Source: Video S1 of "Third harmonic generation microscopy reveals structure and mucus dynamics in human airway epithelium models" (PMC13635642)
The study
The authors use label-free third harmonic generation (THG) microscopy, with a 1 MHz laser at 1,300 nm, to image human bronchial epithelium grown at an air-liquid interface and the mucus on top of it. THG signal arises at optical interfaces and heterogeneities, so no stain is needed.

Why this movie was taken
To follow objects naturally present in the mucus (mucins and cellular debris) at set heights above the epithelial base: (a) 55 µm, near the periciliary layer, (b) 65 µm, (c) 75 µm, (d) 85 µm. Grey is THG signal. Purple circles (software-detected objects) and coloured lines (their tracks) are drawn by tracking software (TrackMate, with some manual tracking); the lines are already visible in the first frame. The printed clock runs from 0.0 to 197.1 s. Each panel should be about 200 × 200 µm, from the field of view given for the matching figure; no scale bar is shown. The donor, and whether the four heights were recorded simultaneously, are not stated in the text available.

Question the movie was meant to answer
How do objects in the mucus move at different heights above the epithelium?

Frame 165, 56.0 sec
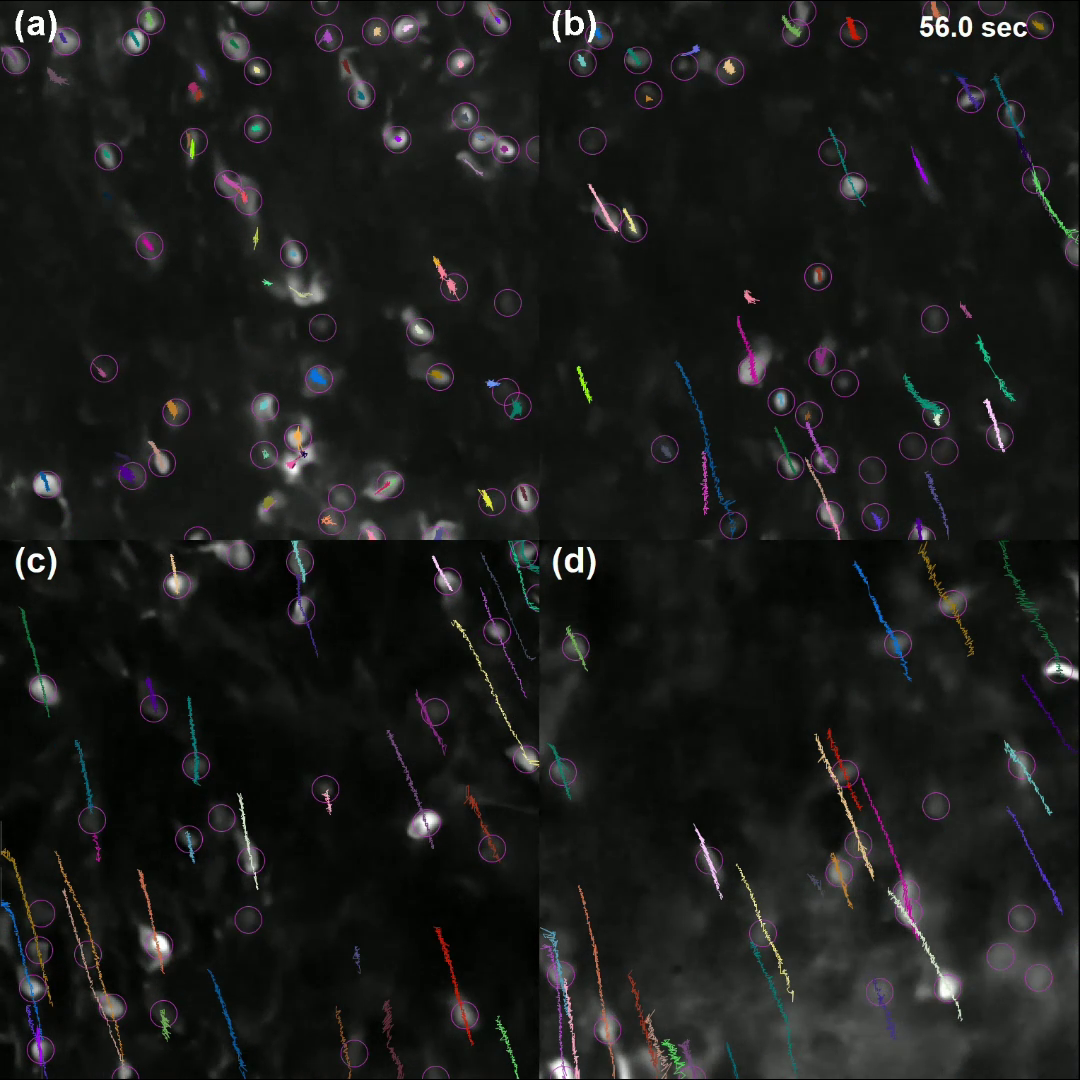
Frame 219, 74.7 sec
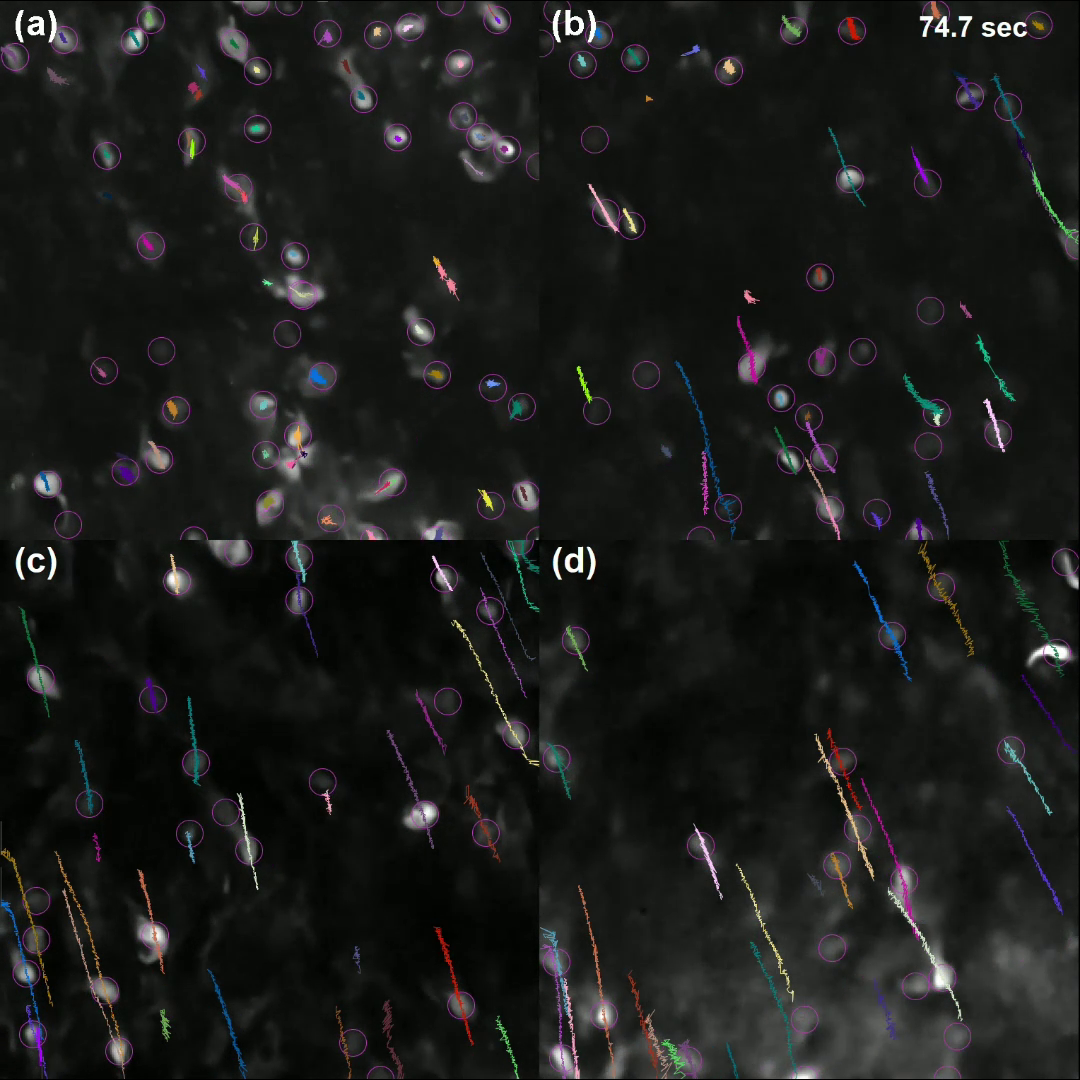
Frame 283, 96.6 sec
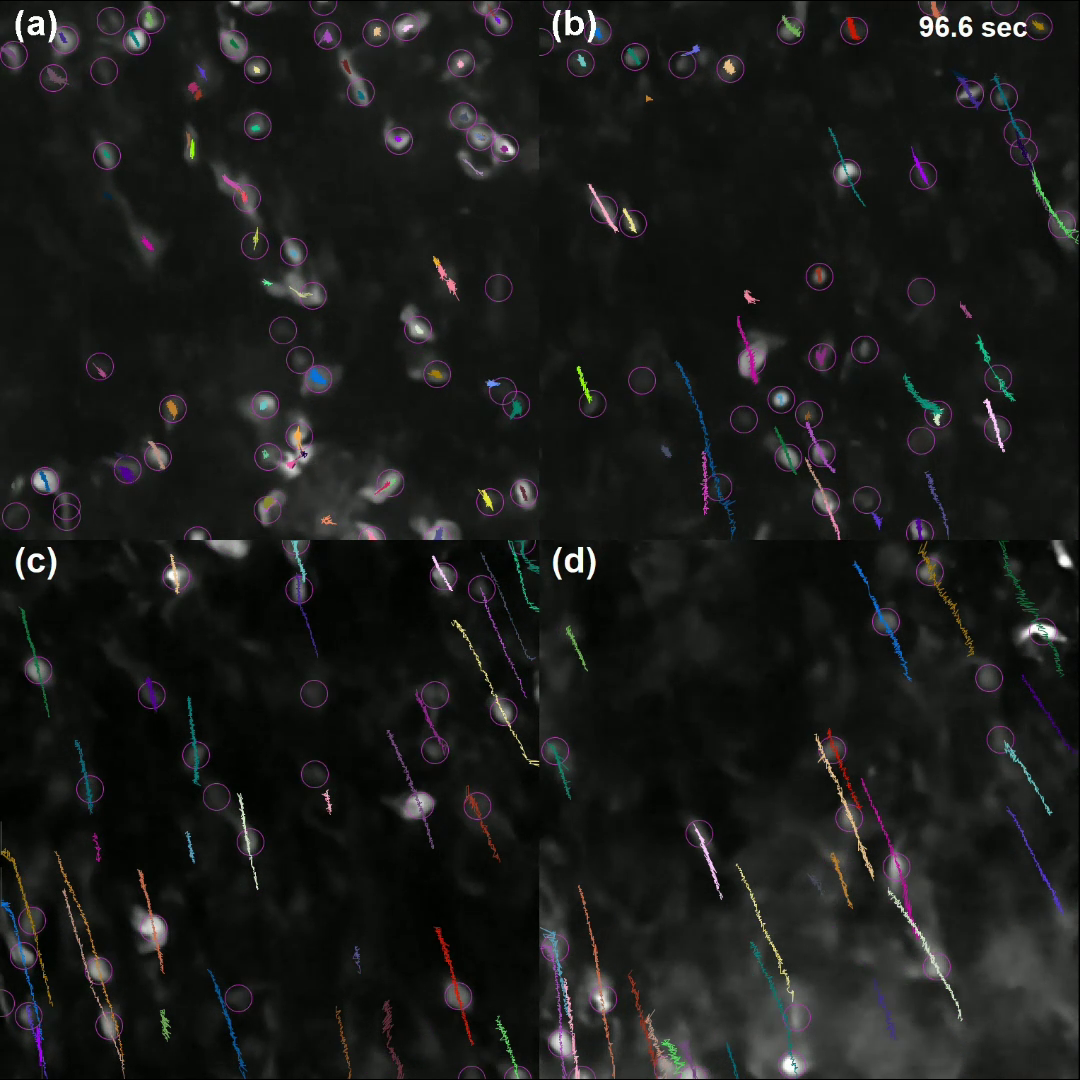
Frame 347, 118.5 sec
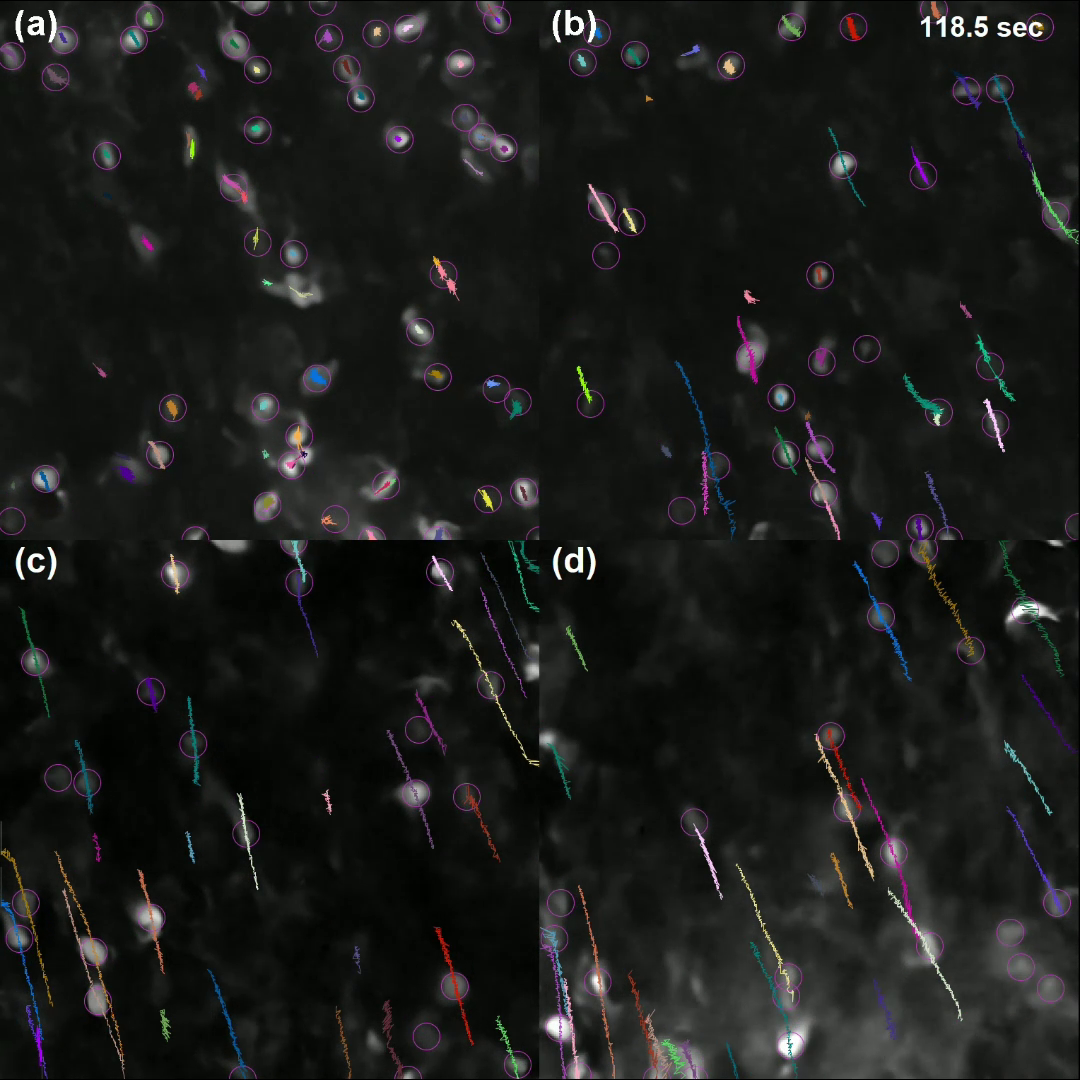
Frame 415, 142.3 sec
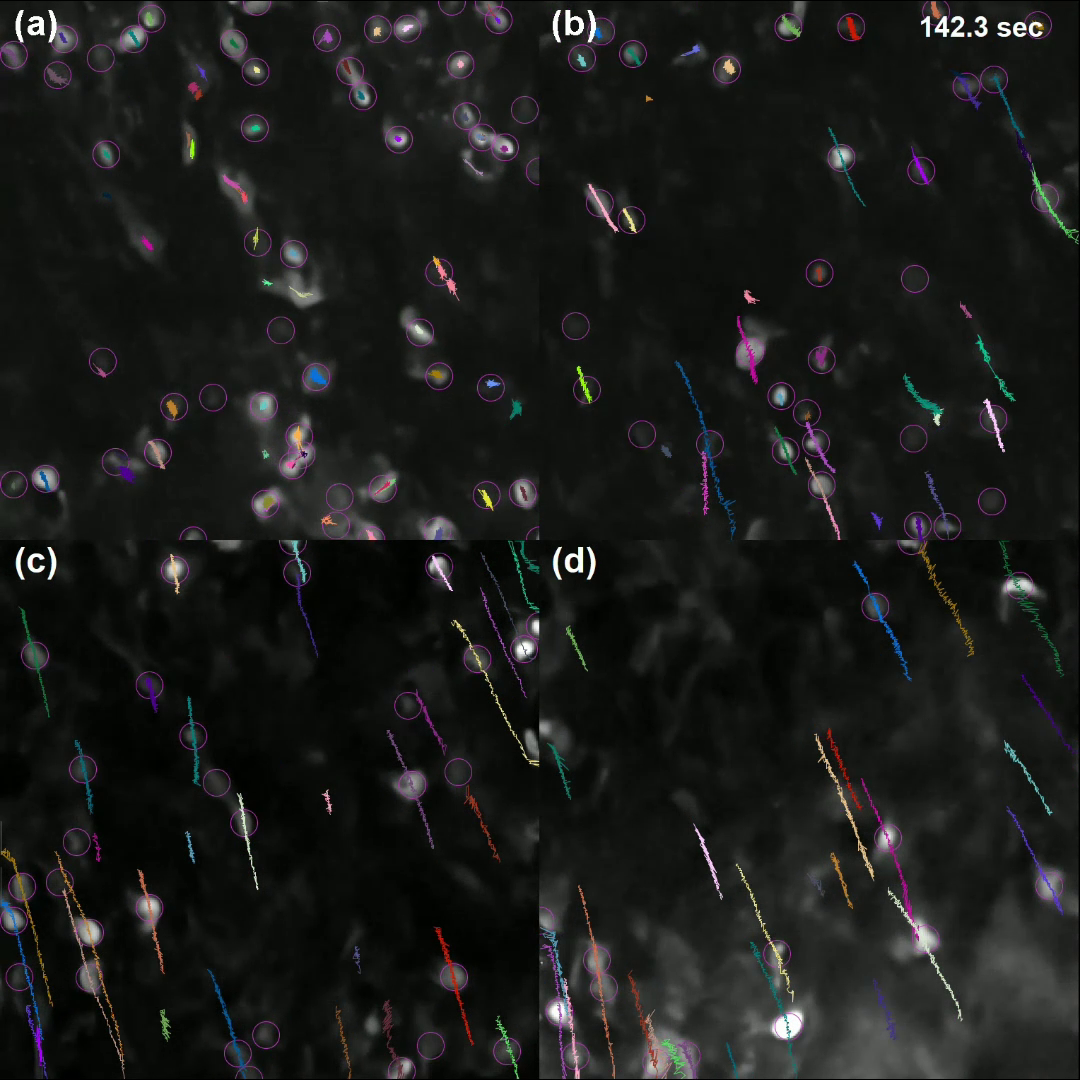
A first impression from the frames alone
Curved body switches shape far faster than the slow shear could rotate it. Frames: the body alternates between arch and flat bar, including arch near 50 s and bar at 56 s, and repeats this later while drifting only about 0.4 µm/s. Established: a rigid body in simple shear turns over a time of order 4π divided by the shear rate, or longer if elongated. At about 0.01 per s that is around 1,000 s or more, and the turning does not reverse. Inference: tilt driven by the creeping gel cannot easily explain back-and-forth changes within 6 s. Alternatives are small vertical bobbing through focus, faster local fluid, a flexible membrane sheet, a bubble or droplet cap whose section changes, or an active cell fragment.

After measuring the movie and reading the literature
Curved mucus body flickers, like its neighbours
A bright curved body drifting in airway mucus looks slightly different in every image, but it stays an arch and varies less than all 13 other bodies measured at its height, so its flicker is ordinary jostling that one picture every 0.64 seconds cannot follow.

The cause of this flicker is not established. My first candidate, ciliary beating shaking the mucus sideways at 85 µm, failed its test. Reading displacement down the image rows as time, the 85 µm plane has no excess at the beat frequency (0.72 relative to neighbouring bands). An artificial shared wobble of only 0.19 µm would have raised this to 2.17. Vertical, very local or weaker motion remains possible but untested.

What is seen is simple. The file contains 308 distinct images, one every 0.642 s. The bright body remains an arch: curvature is positive in every measured image from 44 to 112 s. Consecutive images differ as much as images 6 or 16 s apart, with no memory and no convincing rhythm. The reported arch at 50 s and bar at 56 s are two draws from rapid flicker, made while the right end touched the panel border in 93% of images.

The flicker exceeds simulated noise 3-8 fold, but it is not special. All 13 other bodies measured at 85 µm vary more in area, width and angle, including all five bright ones. Noise explains part of that in dim bodies: 7 of 13 exceed twice their own noise in area. The arch is also nearly saturated, which may hide some of its variation. Bodies do not change together, which argues against whole-plane focus wobble.

The first reader was right that slow turning in creeping gel cannot do this. In-plane shaking of a rigid arch is also insufficient, giving about a fifth of the angle variation. I infer rocking, bobbing through the thin section, or passive flexing. One slow plane cannot separate these. Active movement has no support.

Near the cilia, at 55 µm, horizontal displacement does peak at 8.7-9.2 Hz in each third of the movie, close to the 8.6 +/- 0.2 Hz listed for this donor. That signal is modest: one half of the plane peaks elsewhere and coherence across it is weak. It does not establish the cause 30 µm higher.

The passages of the paper I read describe transport and not shape flicker; Fig 3 could not be opened. None of five other movies is fast enough to test it. Scan-made deformation is already described for THG of flowing red cells, and axial motion is a known pitfall. This is an ordinary undersampled effect of low interest. Fast line scans or short z-stacks of one such body would decide between rocking and bending.

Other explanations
(1) Stage or plane-wide focus wobble, <5%: intensities of other bodies do not change together. (2) Photon or compression noise, <3% for the arch: simulated noise is 3-8 times too small. (3) In-plane line-scan distortion alone, about 5%: simulated jitter is too small, and 5 px amplitude still gives only 2.0 deg; the model is idealised, 8.6 Hz only. (4) Slow turning in creeping gel, <3% for the fast part: no memory over 0.64 s. (5) Specifically, passive flexing of a thin sheet or cap, about 10-15% (a form of the committed reading): not excluded; faint lobes come and go beneath the arch. (6) Active cell fragment, about 2%: no convincing rhythm, and less jitter than neighbours. (7) Edge cropping and sparse frame choice explain much of the 50 s versus 56 s contrast, alongside any of the above.

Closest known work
Nearest: PMC4059650 (opened, passages): THG laser scanning of flowing red cells, whose apparent shape is optically deformed by flow relative to scan. Same: THG, moving bodies, shape in the image differs from true shape. Differs: fast steady blood flow; here in-plane distortion alone is insufficient. PMC7187339 (opened, passages): review; lateral or axial motion misleads multiphoton readings. Same general pitfall, in intravital tissue. PMC13289718 (not opened, abstract): scan distortion by in-plane motion. PMC3553101 (opened, passages): µOCT measures ciliary beat and transport of mucus inclusions; no inclusion flicker in passages read. PMC5510807 (opened, passages): beads near beating cilia; no debris shape change in passages read. Left as new: only that one arch-shaped body and its neighbours flicker in slow single-plane THG of mucus, with the driver unknown.

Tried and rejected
Ciliary beat as a plane-wide horizontal driver at 85 µm: rejected above about 0.2 µm by injection test. Left-right coherence of row displacement: weak, maximum 0.13-0.23, no clear shared beat. Broad rises above surrogates at 65-85 µm (Z 3.7-7.2 in x) were not taken as beat peaks, because block shuffling also removes ordinary row correlation. Common focus change: rejected. Rhythm in shape: none convincing, though width gave p = 0.03 uncorrected. The tracker's zigzag path was not used, since it may include placement error on a saturated ridge. A whole-stack run failed on memory and was redone.

